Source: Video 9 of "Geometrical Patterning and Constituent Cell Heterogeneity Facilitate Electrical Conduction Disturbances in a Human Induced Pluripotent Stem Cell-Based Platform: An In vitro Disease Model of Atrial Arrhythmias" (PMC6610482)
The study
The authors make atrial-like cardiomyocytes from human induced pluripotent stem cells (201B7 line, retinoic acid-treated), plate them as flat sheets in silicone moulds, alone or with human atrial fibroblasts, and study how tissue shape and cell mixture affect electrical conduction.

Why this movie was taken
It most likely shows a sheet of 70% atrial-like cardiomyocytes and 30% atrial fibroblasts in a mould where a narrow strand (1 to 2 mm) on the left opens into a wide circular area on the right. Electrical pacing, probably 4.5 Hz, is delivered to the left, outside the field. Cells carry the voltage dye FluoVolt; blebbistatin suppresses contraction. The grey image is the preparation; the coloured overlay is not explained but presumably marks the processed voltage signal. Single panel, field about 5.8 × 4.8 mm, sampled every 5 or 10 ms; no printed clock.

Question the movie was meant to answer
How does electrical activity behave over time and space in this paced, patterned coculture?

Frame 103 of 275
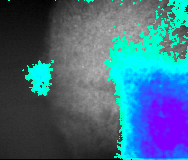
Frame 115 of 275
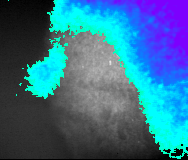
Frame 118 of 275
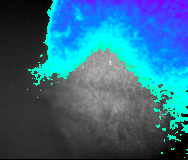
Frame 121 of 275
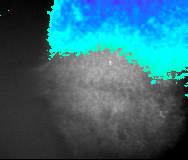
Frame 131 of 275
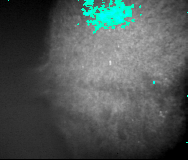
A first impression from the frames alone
The 4:1 rhythm breaks with an early sixth wave, best candidate for re-entry. From the earlier notes on the full movie (these frames are not in the contact sheets): the fifth wave pushes about 0.5 mm farther toward the centre, and a sixth starts at the lower edge only 26 frames later while the upper chamber is still depolarised. The sixth stalls without fusing, and a seventh follows after about 31 frames. After five intervals locked near four beats, an early wave right after the deepest central advance is what a nearly closed circuit would give. A wave entering from unseen tissue would look the same.

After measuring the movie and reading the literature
One early extra wave breaks a 4:1 rhythm
In one paced sheet of human atrial-like heart cells mixed with fibroblasts, the wide chamber fired about once per four paced beats until one extra, weaker wave appeared early at the lower edge; where that wave came from cannot be decided from the movie.

First, what cannot be tested. The movie's grey image is static, so weak activity between the displayed waves is lost, and the field shows only part of the chamber. Whether the early wave re-entered is therefore undecided.

What is seen: a narrow strand of paced human atrial-like cells and fibroblasts feeds a wide chamber. About every fourth paced beat is followed by a wave that starts in the lower chamber, climbs the right, crosses the top and returns to the strand mouth. Four intervals of 43-45 frames occur, not five. One wave of seven then comes early, after 26.7 frames, and the next after 30.1. Pacing is steady and no splice lies there. The observation is real, in one movie of one sheet.

The early wave differs from the rest. Six of seven waves trail a strand beat by 6.2-7.7 frames; it trails by 10.9. Its action potentials are shorter and it stalls high in the chamber. The fifth wave had just returned 0.3-0.4 mm further than any before at three of four columns quoted, though not at column 75.

Several measurements count against re-entry within the view. The fifth return fused with the strand beat, but so did every complete return: six of six fused, and only one was followed by an extra wave. Its delay from fusion, 8.4 frames, is outside the usual range. The gap and lower-left quadrant show nothing before it, although waves 2 and 7 also arrive with almost nothing in the gap, so silence is not proof. Its first pixels lie lower (rows 141-156) than those of the four readable regular waves (rows 110-153), though the patch is small.

In Movie 8, the same sheet at 4 Hz, 14 of 14 measured distal waves start at the lower edge. I therefore now favour entry from tissue outside the view (45%) over a concealed route inside it (35%); a focus or other cause takes 20%. Movie 8's entry is broader, which weakens the match. Causes are inferred, not shown. Re-entry by any route is about 25-30%.

In Movie 6, without fibroblasts at 7 Hz, two circling returns reach the strand slightly early. That makes an echo plausible in this mould, not shown in this sheet.

The paper plots the regular 4:1 stretch but not, in the figures and passages examined, the early wave. Two supplementary images were unreadable. Fibroblast-related re-entry under fast pacing is known; what is new is one unrepeated early wave.

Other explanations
1. Concealed slow route inside the field, launched where the fifth return and the paced beat of frame 202.5 fused: 35% (was 50%). For: same columns as paced waves; waves 2 and 7 also arrive with almost no gap overlay; crossing about 2.1 mm in 60-80 ms needs about 3 cm/s, near the visible front (about 2 cm/s). Against: fusion occurs in 6 of 6 complete returns (waves 1-5, 7) at 17-18 frames after onset, and only 1 of 6 is followed by an extra lower wave; delay from fusion (frame 205) is 8.4 frames and from the beat 10.9, both outside the usual 6.2-7.7 from the beat; nothing shown in the gap.
2. Pure loop closed by the fifth wave within the field, the first reader's favourite: about 15%, counted inside rival 1. For: deepest return just before (1 of 1). Against: no displayed link, though the lower-left tissue fires fully in Movie 8; column 75 was not deeper. Re-entry by any route, seen or unseen: about 25-30%.
3. Focus or triggered beat in the lower chamber, or other causes: 20%. For: small local onset; the paper allows some nodal-like cells. Against: 6 of 7 waves are locked to pacing.
4. Splice, display or pacing artefact: under 3%, within the 20%.

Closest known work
PMC6610482 (source, opened at passages and figures): nearest. Same sheet and movie, with block, alternans, the 4:1 stretch and, in cardiomyocytes alone, a circling wave after unidirectional block. Left as new: the one early weak wave and its timing.
PMC5681702 (opened at passages): simulation; fast pacing across a fibroblast clump gives re-entry, including through uneven recovery. Same: rapid pacing, fibroblasts. Differs: ventricular model, no mould expansion, real re-entry shown.
PMC4829862 (opened at passages): fibrotic rat ventricular monolayers at 3.5 Hz develop discordant alternans and re-entry. Differs: no isthmus, connexin knock-down, demonstrated re-entry.
PMC10798559 (opened at passages): patterned human atrial coculture; no comparable event in those passages.
Auerbach 2011 and Rohr 1997 are cited by the source; not found or opened, so they remain leads.

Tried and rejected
Weak-threshold gap signal: impossible, static grey. Phase maps and singularity tracking: not run, no sub-threshold data. Fusion as a sufficient trigger: rejected, 1 of 6. My first claim that wave 6 shares the paced waves' exit patch: narrowed to the columns only; its rows are lower. My first claim that its delay from fusion equals the usual delay: withdrawn (8.4 frames against 6.2-7.7). Visible lower-left return limb: zero in frames 203-215, while the measure reads 1.0 in Movie 8. Return waves resetting the strand: none in Movie 9 (residuals within 0.43 frame), found twice in Movie 6. Free-running distal pacemaker: argued against by 6 of 7 fixed delays. Movie 4 as extra comparison: identical to Movie 5.

